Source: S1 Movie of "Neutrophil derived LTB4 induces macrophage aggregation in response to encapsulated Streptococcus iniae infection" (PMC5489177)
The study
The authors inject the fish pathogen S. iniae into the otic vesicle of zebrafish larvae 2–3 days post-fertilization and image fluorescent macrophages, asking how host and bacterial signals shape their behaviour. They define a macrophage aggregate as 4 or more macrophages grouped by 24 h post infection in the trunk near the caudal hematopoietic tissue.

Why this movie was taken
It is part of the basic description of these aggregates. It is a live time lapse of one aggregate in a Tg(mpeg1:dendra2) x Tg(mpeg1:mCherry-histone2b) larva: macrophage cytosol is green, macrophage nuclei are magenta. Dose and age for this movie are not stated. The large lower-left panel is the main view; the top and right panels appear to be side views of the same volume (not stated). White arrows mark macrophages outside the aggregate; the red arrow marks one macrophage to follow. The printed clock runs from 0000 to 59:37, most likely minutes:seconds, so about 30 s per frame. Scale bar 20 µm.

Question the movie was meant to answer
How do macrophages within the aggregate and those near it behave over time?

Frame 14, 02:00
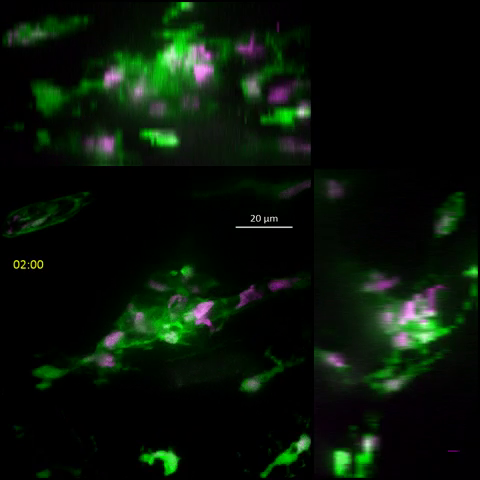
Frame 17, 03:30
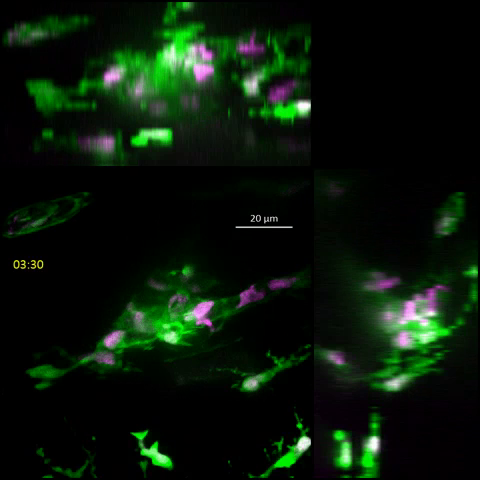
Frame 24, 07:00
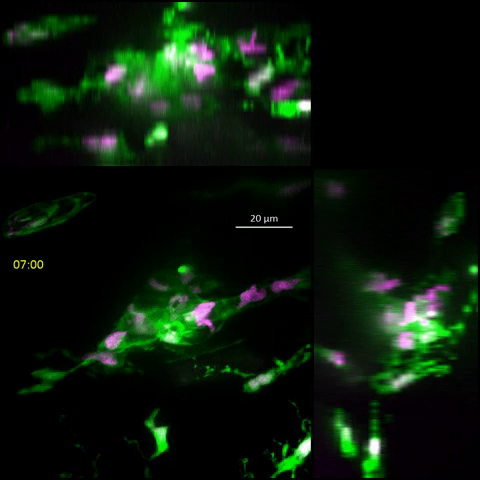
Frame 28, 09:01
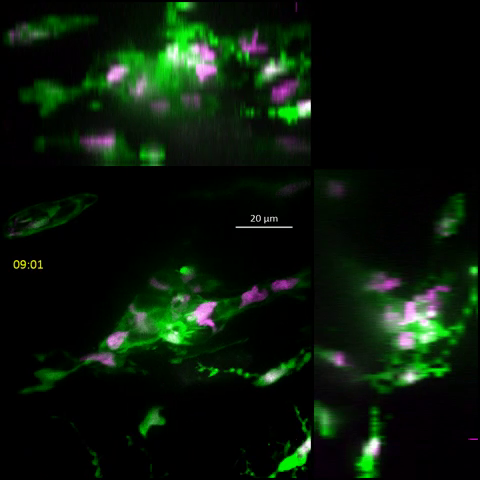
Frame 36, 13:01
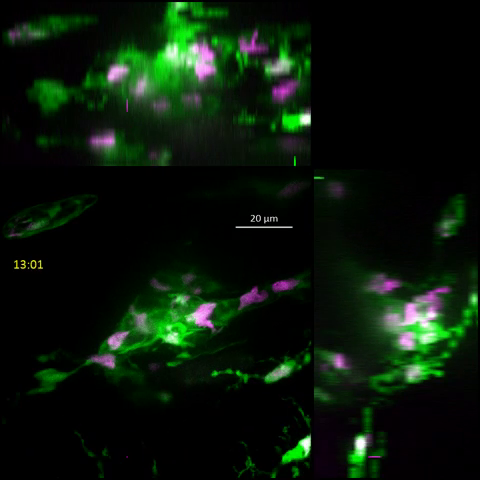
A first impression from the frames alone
Two macrophages use the same curved surface over the aggregate, one to crawl and one to probe. Seen: in the side view the crossing cell's sheet, its stretched nucleus and its final deep process all lie on one smooth arc (frames 48-129). From about frame 63 to 118 the branched neighbour's upright process forms a row of dots close to the same arc, although this cell lies some 40 µm away in the main view. The dots vanish when that process retracts (frames 114-121). Inference: a continuous tissue boundary (basement membrane, vessel wall, or the underside of skin or muscle) probably guides both cells and may also cap the aggregate and keep passers-by out of the core. The notes inferred a surface from one cell; a second, independent cell makes it more likely.

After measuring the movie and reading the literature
Two macrophages lie along one curved body contour
In one infected zebrafish larva, a macrophage crawled around a clump of macrophages along a smooth curve, and an arm of one other macrophage about 36 µm away later came within about 2 µm of that curve, which may simply be the underside of the skin; nothing shows that the curve guides the cells.

Macrophages in a larval tail live in thin spaces between skin, muscle and vessels. The first reader proposed that two of them, one crawling past an aggregate and one extending a process, use one curved surface that may also cap the aggregate. The decisive test, a labelled tissue boundary or the raw stack, is not available, so the surface itself is inference.

The closeness is real. The crossing cell slides ventrally along a smooth arc; a circle fitted to it alone has a radius of about 36 µm and a scatter of 0.8 µm. The branched neighbour, about 36 µm away along the body, later raises an upright process whose beads match side-view dots, confirmed in the top view. In frames 95-118, 92 of 102 bead points, all from this one process, lie within 2 µm of the circle; random placement does as well in 1.0% of cases, though the site was chosen after viewing.

Other measurements speak against one shared surface. The process is less steep than the crossing cell's path (slope -1.07 against -1.57) and so cuts across the curve. The same neighbour's horizontal process is within 2 µm in only 18 of 44 points and up to 4 µm outside. Its soma edge lies slightly inside. A same-frame comparison had too few clean pairs. Sections are about 2.6 µm apart, so one surface and two nearby layers cannot be told apart.

The reader's time window also needs correcting: from frame 63 to about 94 most bright dots are the crossing cell's own sheet. The dots are optical sections of an oblique process (inference).

The simplest explanation is anatomy. The arc hardly changes along the body axis, and its lowest point is at nearly the depth of the cells further ventral (z 373 against a mean of 367), as in a cross-section of the ventral tail with its fin fold. Figure 1B shows an aggregate just inside the ventral body edge. I favour the underside of the skin at about 0.5, chance or separate layers at 0.25.

Guidance, probing and capping are untested. The aggregate's own process reaches the arc, and one fin macrophage came to its extrapolated deep side and left.

The paper's legend reports the circuitous path but no surface; none of its figures tests one. Leukocytes following sub-epidermal collagen in larvae are known (PMC6581915). What is left is one modest instance in one larva.

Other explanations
1. Separate layers or free space, close by chance or within a few micrometres, about 0.25. FOR: different slope, horizontal process up to 4 µm outside, z-step about 2.6 µm. AGAINST: random placement agrees as well in 1.0% of cases, though the site was chosen after viewing.
2. Outer wall of the caudal vein or matrix edge of the haematopoietic tissue, about 0.15. FOR: macrophages can lie outside a vein wall (PMC8115330). AGAINST: apex lines up with the presumed fin plane.
3. Muscle or myoseptum surface, about 0.1. FOR: leukocytes prefer myosepta in larval skin (PMC6581915). AGAINST: no segmental feature seen.
4. All dots belong to the crossing cell: rejected for frames 95-118, true for most of the row in frames 63-94.
5. A cap that keeps passers-by out: not supported. The aggregate's own process reaches z about 460-465 at y 336, at the arc. One fin macrophage came up to the extrapolated deep side of the arc (frames 37-44) and turned back; 1 of 1 cell cannot separate a barrier from wandering.

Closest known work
PMC6581915 (opened, passages), the nearest: in zebrafish larval skin, neutrophils and macrophages prefer the myosepta and crawl next to collagen I fibres beneath the epidermis. Same: leukocytes using the sub-epidermal matrix as a route. Differs: labelled collagen, tumour/wound setting, no bacterial aggregate. Left as new: only that, in one movie, a process of a second cell lies close to the path of a cell rounding an aggregate.
PMC8115330 (opened, passages): macrophages on the outer side of the vein wall and their migration. Differs: vessel, no aggregate.
PMC6080847 (abstract opening only): collagen I meshwork beneath larval epidermis; a candidate surface.
PMC5489177 (source, opened): reports the circuitous path only.

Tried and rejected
Regular dots as varicosities: spacing matches optical sections. Frame 63-94 row as the neighbour's: most dots match the crossing cell. Early crossing-cell misfit as a second surface: drift correction lowers the circle's scatter from 2.7 to 2.2 px. Neighbour's soma as support: its edge is inside the circle. Neighbour's horizontal process as support: it came out against, 18 of 44. Same-frame comparison of both cells: too few clean pairs. Literature searches found no paper testing this in bacterial aggregates.

